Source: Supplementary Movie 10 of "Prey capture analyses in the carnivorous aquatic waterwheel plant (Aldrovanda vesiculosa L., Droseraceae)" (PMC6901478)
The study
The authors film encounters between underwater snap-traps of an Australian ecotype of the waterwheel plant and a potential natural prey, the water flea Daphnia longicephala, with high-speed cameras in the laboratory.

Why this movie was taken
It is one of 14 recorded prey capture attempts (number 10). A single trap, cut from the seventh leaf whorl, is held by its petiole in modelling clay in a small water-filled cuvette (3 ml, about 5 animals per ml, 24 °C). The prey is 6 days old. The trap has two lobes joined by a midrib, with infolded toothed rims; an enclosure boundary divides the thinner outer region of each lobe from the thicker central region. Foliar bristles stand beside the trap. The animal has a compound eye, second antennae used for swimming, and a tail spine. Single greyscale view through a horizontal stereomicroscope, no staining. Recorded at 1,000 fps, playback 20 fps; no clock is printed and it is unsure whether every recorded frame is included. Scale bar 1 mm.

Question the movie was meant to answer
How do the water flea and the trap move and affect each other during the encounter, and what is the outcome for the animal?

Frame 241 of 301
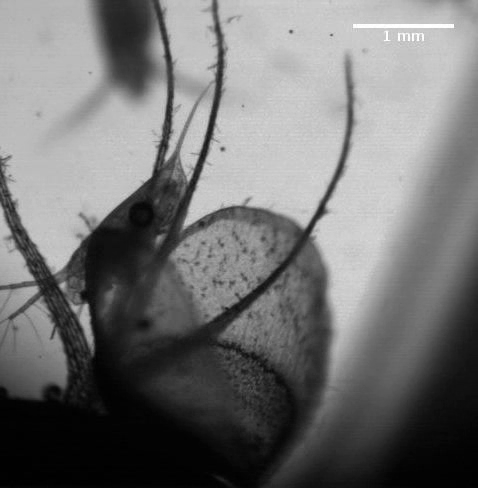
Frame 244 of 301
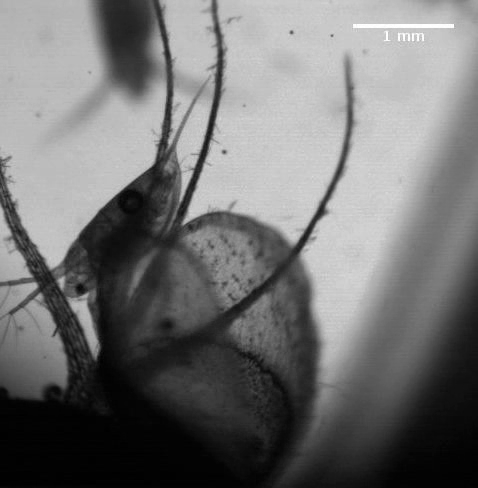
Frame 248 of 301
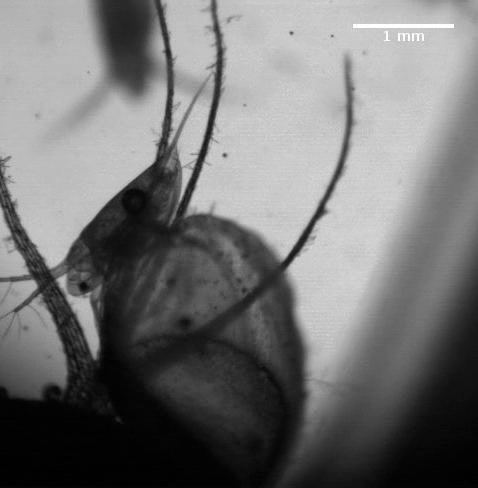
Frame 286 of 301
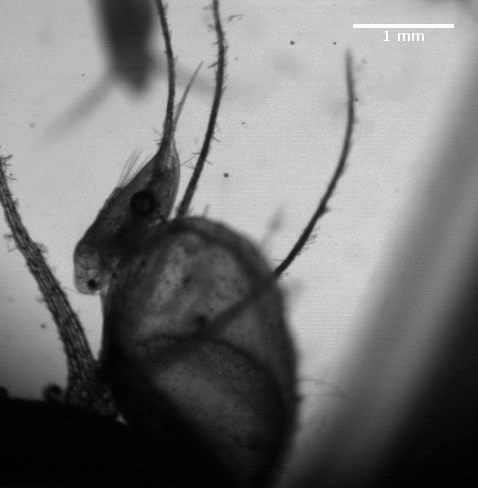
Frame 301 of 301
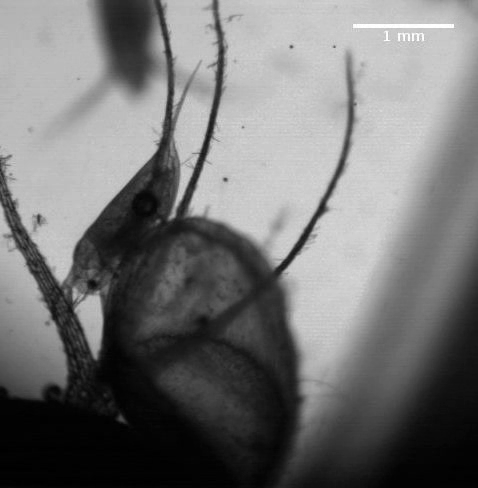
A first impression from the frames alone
Suspended particles above the entrance speed up toward the trap during the snap and keep moving after the lobes stop. Seen in frames: a sharp particle between the bristles sinks slowly and steadily for over 200 frames. It then drops about 0.2 mm in roughly 35 frames around the snap, several times faster than before, and is still faster than its earlier rate at the end. A smaller particle above it holds almost the same height for about 250 frames and starts to descend only after about frame 249. A third particle near the second flea drifts sideways instead, so the flow is not uniform. The notes mention only slight drift and suggest that expelled water pushes the flea outward. At this place the water moves trapward while the flea is pushed away. Inference: closure sets up a circulating flow, with water drawn in behind the moving lobe margins and perhaps jets elsewhere along the rims. Lobe contact then becomes the more likely cause of the flea's jump, and the later inflow could help return prey to the rim. Distances are read from contact sheets and particle depth is unknown.

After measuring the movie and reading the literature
Snapping waterwheel trap stirs the water nearby
In one filmed snap of the underwater waterwheel trap, all six drifting specks that could be tracked changed their motion as the trap shut and were still sinking faster than before when the film ended about 50 frames (probably 50 ms) later.

What is missing comes first: there is no snap without an animal, no particle depth and no view of the water between the lobes, so the cause of the motion described here is inferred.

Specks in the water act as accidental tracers of what a waterwheel trap does to its surroundings, and the first reader's observation holds. I followed six through the snap. The sharp one beside the bristles sinks at about 0.15 px/frame for 230 frames, reaches 0.89 (roughly 9 mm/s) within a few frames of the lobes moving, and is still twice its old speed at the end. All six exceed their pre-snap variation during the snap, but only four do so downward; one moves left, away from the trap, and one right. After closure all six sink faster than before. A fixed feature did not jump, so a jolt is excluded to about a pixel.

Four particles move in directions compatible with water filling the space behind the broad lobe. This was judged by eye, not fitted. The smaller upper particle is shifted sideways, then drawn down fastest some 15 frames after the lobes stop; its apparent upward push is within noise.

One of five other movies opened gives a repeat, from one particle: in PCA 2 it is swept sideways about 12 px during closure and then follows a near-semicircle back toward the trap. Regional averages in that movie show no lobeward flow during the snap. PCA 12 shows a lobeward reversal on one side and no change below the opening, with contaminated tracking. Three movies were not tested.

Closure as driver of the early kick is likely. A shed vortex is possible but rests on two particles. Two rivals remain. The flea is thrown up about 0.2 mm and must push water back past itself. Its left antenna sweeps at frames 250-268, with a branched, defocused structure moving on the other side; this could drive much of the late, increasingly uniform sinking, although an earlier stroke changed particle speed little.

The reader's further steps are not supported. Motion outside the lobe does not tell whether contact or expelled water moved the flea, and no return of prey by inflow was seen beyond slight settling.

The paper tracks only the animals (text; Figs 2, 3, 5; supplement) and says induced water movement relocates prey little. The nearest other paper opened concerns bladderwort suction. No flow measurement around this trap was found. The effect is physically expected; its record here is small.

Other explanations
1) Counterflow around the displaced flea: the body jumps ~0.2 mm in ~8 frames beside A. For: timing and direction at A. Against: A keeps moving ~50 frames after the flea stops, and C, D, G lie 1-2 mm away. About 0.2 as main cause of A's kick; cannot be separated without a prey-free snap.
2) Antennal stroke after the snap: the left antenna sweeps at f250-268, and a defocused branched structure over the broad lobe, possibly the other antenna, moves at f252-290. For: overlaps B's acceleration and the slow rise in C, D and F, and the late downward speeds of widely spaced particles become similar (0.19-0.33), which suits bulk flow. Against: A's kick is earlier; an earlier stroke (f165-200) went with changes of only ~0.1 px/frame in A and B. About 0.4 for the late phase.
3) Second flea: active only f15-50, when B's sideways speed rose by ~0.1-0.15 px/frame, so animals do move tracers a little; its region is flat at the snap. Unlikely.
4) Settling or background convection: explains slow pre-snap sinking only; cannot give A's sixfold jump.
5) Camera or cuvette jolt: excluded to about 1 px by the fixed feature and by differing particle directions.

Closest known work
PMC6901478 (opened, source): same trap, prey and movie; says induced water movement does not relocate prey much, measures no flow. PMC5431978 (opened at passages) is the nearest other paper opened: Utricularia suction traps, prey carried and looped by strong inflow. Same: a plant trap's motion moves water. Differs: suction chamber, milliseconds, prey tracked inside; here open snap lobes and passive specks outside. Seen in search only: PMC4717191 (suction-trap review), PMC4902084 (Venus flytrap snapping in air and water). What is left as new: measured motion of passive particles around a closing Aldrovanda trap, in one movie plus one particle in another. Searches cover open titles and abstracts only. Flow behind closing plates is established fluid mechanics.

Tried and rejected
Automatic spot linking in PCA 2 and 12: many detections were glass specks, hairs or mislinks, with impossible motion even on the scale bar; regional medians there are weak evidence either way. A second PCA 2 seed was a false lock. First seeds for E and F jumped to other objects; F was replaced by a linked track, E dropped. B's upward push was dropped as within the null. Contact-versus-water as cause of the flea's jump could not be decided.

